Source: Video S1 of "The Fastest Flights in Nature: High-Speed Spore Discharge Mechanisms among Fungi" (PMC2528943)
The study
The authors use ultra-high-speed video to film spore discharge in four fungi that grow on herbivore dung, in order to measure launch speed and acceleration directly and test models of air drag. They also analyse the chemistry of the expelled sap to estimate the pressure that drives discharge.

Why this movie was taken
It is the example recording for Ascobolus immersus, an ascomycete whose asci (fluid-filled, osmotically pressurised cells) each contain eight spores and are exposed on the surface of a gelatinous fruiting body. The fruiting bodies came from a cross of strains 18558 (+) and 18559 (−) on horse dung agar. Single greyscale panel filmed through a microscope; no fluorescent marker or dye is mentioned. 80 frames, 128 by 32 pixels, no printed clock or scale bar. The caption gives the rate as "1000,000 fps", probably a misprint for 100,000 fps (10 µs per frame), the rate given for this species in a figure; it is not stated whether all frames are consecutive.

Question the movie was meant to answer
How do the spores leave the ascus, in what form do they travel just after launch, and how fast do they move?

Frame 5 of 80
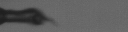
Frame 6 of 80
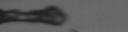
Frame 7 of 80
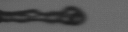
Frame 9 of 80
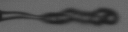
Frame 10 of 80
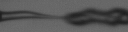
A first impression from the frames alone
The train shortens faster than surface tension alone should allow, hinting at an elastic tether between spores. Seen: the head advanced about one ascus width between frames 6 and 7, about 0.8 per frame to frame 9, and about 0.7 from frame 9 to 10. The train's rear advanced about 1.2 widths per frame in frames 9-12. The off-centre bulge moved at an intermediate speed, so the whole body is being strained, not just its ends. Known physics: a retracting liquid column draws in at its ends at about sqrt(tension/(density x radius)) while its middle is barely affected. With water-like sap and the scale from drop ringing (train radius about 33 um), both ends together should close at about 3 m/s at most. The frames give about 4 m/s, and the head's deceleration is a few times what tension on its cross-section would supply. Later contents leaving faster could explain the quick rear, but would not brake the head. Inference: stretched mucilage linking the spores may be recoiling. This would revise my notes, which credited mainly surface tension, and would give the spore coat a role in keeping the projectile compact and reducing drag. The excess is less than twofold and positions are blurred, so this is suggestive only.

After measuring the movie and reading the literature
Fungal spore train shortens as it flies off
In the one launch filmed, the eight-spore mass of a dung fungus shortened somewhat faster than surface tension alone predicts; a rear that left the cell faster than the front could explain much of this, and an elastic tether is neither shown nor excluded.

When an Ascobolus ascus bursts, eight spores leave as one wet, lumpy train. The first reader saw it shorten quickly and proposed a stretched mucilage tether. The shortening is real in the single launch available (1 of 1). Its cause is not settled.

The published still of this recording is frame 9 and carries a scale bar, giving about 3.76 µm per pixel and 10 µs per frame. The head slows from about 20 to 15 px/frame between frames 6 and 9, the middle bulge holds 18-21, and the rear rises to about 24-26 once free. Interior patches show the same ordering. Volume is conserved within 3% from frame 8 to 9 and the centroid moves at about 17 px/frame, so the strain is internal. The ends close at roughly 3.0-3.8 m/s.

A free sap drop in the same movie rings with a period of 3.5 frames, fixing tension over density near that of water. Two ends of a 7 px column should then close at about 2.8 m/s, so the excess is at most about 1.35-fold. A slice model launched at uniform speed with this tension misses by 3.9 px rms and puts the head up to 9.5 px too far ahead. In that narrow sense the reader was right.

Letting the rear leave about 1.7 m/s faster than the front cuts the misfit to 2.15 px, the best of the models tried, and a mild added pull then worsens it. But two measurements count against this account. Patches in frames 6-7 differ by only 1-2 px/frame, not the 4.5 the fit needs. And the residuals are patterned: the model contracts too early and too little later, as a stronger pull after frame 7 would give. I put it at 45%.

Elastic recoil stays at about 25%. The head brakes several times harder than my hand estimate of the neck's capillary pull, but runs with strong tension collapsed numerically, so the decisive test was not achieved. Head flattening, a neck mistaken for the rear end, and tilt in a single view could be the main cause at 20%.

No other movie offers a second Ascobolus launch; Podospora shows spores joined by appendages, a different anatomy. The source paper already states that surface tension can pull the spores together after launch without measuring it, and the retraction law is standard. What is added is one calibrated contraction rate; mechanism is untested.

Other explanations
1. Elastic recoil of inter-spore mucilage, or of spores squeezed in the pore and rounding up: about 25%. For: near-uniform speed in 6->7 then head braking of about 1.7 px/frame2 (about 6e4 m/s2), roughly 3-6 times my hand estimate of neck capillary pull (0.28-0.58 px/frame2; inference, not a tool output); late, strong contraction in the residuals; with no gradient 2.1 kPa helps slightly (3.85 to 3.41); elasticity with no gradient fits at 2.68 against 3.86 for capillarity alone. Against: no improvement once a gradient is allowed. Needed test not achieved: high-tension runs collapsed numerically (rms 25-46), and the elastic fits may sit in local minima. No mechanical test of the mucilage exists here.
2. Apparent effect of reshaping or optics (flattened head rounding, rear mark being a neck before frame 11, tilt, blur) as main cause: about 20%. Untested with one view. Against it as sole cause: interior patches also differ in speed.
3. Surface tension alone with uniform launch: about 5%. rms 3.86; water-like tension 3.33; freely fitted tension is 211, over twice the ringing value, and gives 2.85.
4. Air drag on the head: negligible, about 7% of capillary pull (my estimate).

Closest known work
Nearest: PMC2528943 (opened), the source paper: same movie, reports contraction and credits surface tension. Left as new: a calibrated contraction rate for one launch, slightly above the capillary estimate. PMC6820550, recoiling liquid filament (passages opened): the law sqrt(sigma/(rho R)) used here, for a plain liquid. PMC11648854, squirting cucumber (passages opened): turgor-driven ejection whose seed speed falls with time, opposite in sign to the faster rear fitted here. PMC9039801 (searched for Ascobolus, ascus, Yafetto; no match). PMC6833328 and PMC3971717 are not in the open collection, so not excluded. Ten searches: no title or opening returned reported elastic recoil in an ascus projectile.

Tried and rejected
Frame differences in a check (uint8 overflow), redone in a check. Slice model from frame 8: uniform-speed runs left the rear 9-16 px short at frame 12 (assumed 17.5 px/frame throughout); all constant-tension runs collapsed; the gradient run used speeds already measured, so its agreement is partly built in. A check: gradient-plus-elastic modulus went to zero, possibly a poor start. Sap-jet tip as a capillary control: tip jumped as drops detached, not used, so the only capillary calibration is drop ringing from one drop. Edge blur was uneven (4-10 px), not used. Podospora blob tracking merges spores in frames 34-45, qualitative only.

